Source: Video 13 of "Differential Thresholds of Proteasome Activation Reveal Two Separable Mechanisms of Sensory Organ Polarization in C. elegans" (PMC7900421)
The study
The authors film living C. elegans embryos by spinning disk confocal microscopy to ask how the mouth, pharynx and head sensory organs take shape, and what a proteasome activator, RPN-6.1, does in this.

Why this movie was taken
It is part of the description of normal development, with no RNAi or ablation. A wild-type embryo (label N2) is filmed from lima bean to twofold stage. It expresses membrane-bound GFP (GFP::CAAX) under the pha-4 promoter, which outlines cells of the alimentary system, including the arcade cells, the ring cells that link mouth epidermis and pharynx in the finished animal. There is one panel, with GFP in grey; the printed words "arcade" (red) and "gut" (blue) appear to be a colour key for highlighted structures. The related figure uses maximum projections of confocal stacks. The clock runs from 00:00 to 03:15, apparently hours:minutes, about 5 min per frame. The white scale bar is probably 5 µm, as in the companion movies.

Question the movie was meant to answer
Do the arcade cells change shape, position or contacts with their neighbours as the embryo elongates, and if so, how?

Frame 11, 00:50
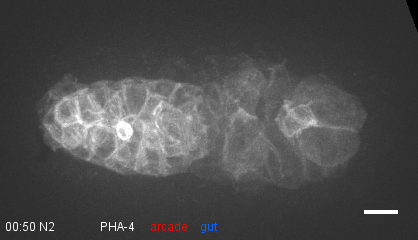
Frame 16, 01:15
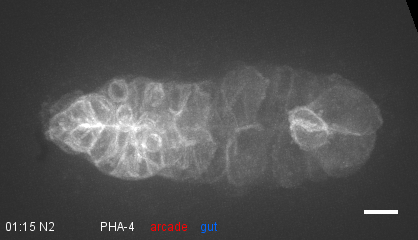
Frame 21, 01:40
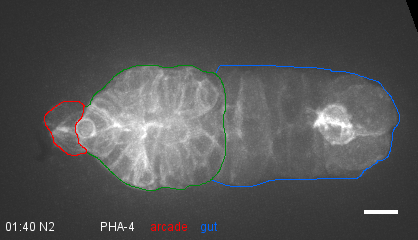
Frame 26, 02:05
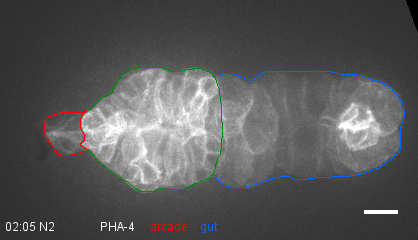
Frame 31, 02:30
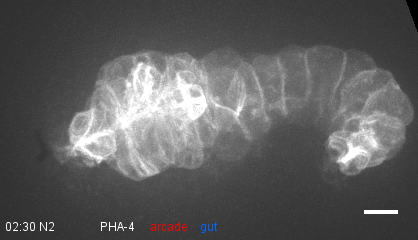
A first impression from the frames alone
Midline organization appears in the pharynx first and in the arcade cells later, as if it spreads forward. Seen: the pharynx has a nearly continuous bright midline by 01:00, while a clear line from the front tip to the pharynx crosses the arcade group only between about 01:35 and 02:05, with contact kept throughout. Known: arcade cells become epithelial after the pharynx and link it to the epidermis. Inference: the polarized pharyngeal tip could template the arcade axis through direct contact, so that the tube is zipped forward cell by cell. The alternative is an independent arcade clock that simply runs later. GFP::CAAX marks all membrane, so the line may not be apical.

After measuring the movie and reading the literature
Arcade midline clears late; forward spread unproven
In one filmed worm embryo the cells that link mouth and throat show a clear midline later than the throat does, but in most frames that line is weakest next to the throat, and nothing here shows that the throat passes its order forward.

The worm's mouth, arcade cells and pharynx must join into one tube. The first reader saw a midline in the pharynx before one in the arcade cells and proposed that the pharynx passes its order forward. That cause is untested: it needs ablation of front pharyngeal cells or an arcade-specific apical marker, and this paper's movies have neither.

The timing holds in part, in the one embryo with this marker. The pharyngeal midline beats its off-axis bands in 7 of 7 frames 13-19 and 14 of 18 overall. From 01:30 the front and middle of the arcade beat theirs in 12 of 12 frames, but the rear third in only 8 of 12. A line also reaches the tip at 01:00 and then comes and goes, before the arcade is outlined and while it overlaps the pharynx. The arcade dims and the embryo turns later, as the legend warns.

The direction is not shown. Simple forward spread should favour the rear of the arcade, yet that third is weakest in 11 of 11 frames 17-27 by relative contrast and 9 of 11 by absolute contrast. I first read this as tip-first. Absolute contrast does not support that: the tip is strongest in only 3 of 11 frames, or 5 with its edge trimmed, and at frames 13 and 14 the rear is strongest.

PAR-6 marks apical surfaces and gives mixed evidence. In Video 1 an axial patch stays stronger than the gap behind it in 10 of 10 frames from 48 to 84 min, though a faint early bridge exists and the patch is unlabelled. Figure 7A labels an arcade spot apart from the pharynx line. One depleted embryo gathers anterior PAR-6 without joining. Against this, the pharyngeal PAR-6 front moves forward before joining in 2 of 2 joining embryos measured in Video 9, from x 148 to 111 in the control. Tissue movement and spreading polarity would look alike.

On balance an anterior arcade focus that later joins the pharynx is most likely, at about 60%. This is close to what the source says and draws, and a review describes an arcade rosette with a polarized tip. Linkage between comma and 1.5-fold is also in print. What remains new is a small detail from one embryo, the weak rear arcade line. Forward templating is not excluded, at about 12-15%, but it is not supported here.

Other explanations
(a) FORWARD TEMPLATING BY THE PHARYNX TIP (about 15%). For: the pharynx is earlier; a PAR-6 front moves forward before joining in 2 of 2 joining embryos measured; rear third strongest at frames 13-14. Against: rear third weakest in 9-11 of 11 frames 17-27; separate axial patch in 1 of 1; labelled arcade spot apart from the pharynx line. 
(b) PROJECTION AND VISIBILITY as main cause of the apparent arcade delay (about 20%). For: arcade overlaps the pharynx before about frame 17, the line at 01:00 comes and goes, and bright pharynx can dilute rear contrast. Against: PAR-6 movies show the pharynx before the join in 3 of 3 panels. It probably affects the exact times in any case. 
(c) TRUE BACKWARD WAVE (about 5%). For: frames 17-18 are front-heavy. Against: no steady rear advance in frames 21-28 (0.46, 0.34, 0.36, 0.39, 0.17, 0.14, 0.17, 0.54), and the tip is strongest in only 3-5 of 11 frames by absolute contrast.

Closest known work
NEAREST OPENED: PMC7900421 (source; passages and figures): same movie and cells; reports arcade polarization, constriction and later joining; does not time the midlines. 
PMC13072950 (review, passages): arcade rosette with a PAR-6, DLG-1, HMP-1 and NMY-2 tip, and ZEN-4 and PAR-6 required for arcade polarization; no pharynx templating in the passages read. 
PMC4395870 (passages): pharynx is unlinked at about 350-380 min and linked between comma and 1.5-fold. 
PMC3764189 (passages): tube linking with common polarity elsewhere in the gut; cites the arcade papers. 
PMC7544503 (searched inside, no match for arcade). 
Not opened: Portereiko and Mango 2001, Portereiko et al. 2004, Von Stetina and Mango 2015 (seen only as citations). 
LEFT AS NEW: only the frame-by-frame weakness of the rear arcade line, in one embryo, a small descriptive detail.

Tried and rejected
"Strongest and earliest at the tip": withdrawn, because dividing by dim flanks inflated the tip; absolute contrast supports it in only 3-5 of 11 frames. "The pharyngeal front barely advances in the depleted embryo": withdrawn. Component tracking in Video 9 failed in row 4 and for the rear edge of the row 2 cluster, where the asterisk interferes; threshold 60 merges everything, so only 120 is quoted. The free ridge path wandered at frame 25. Video 8 crops were cut across panels; only the control is used. Videos 10 and 12 do not show the arcade axis well. Title searches for the main arcade papers did not return them.

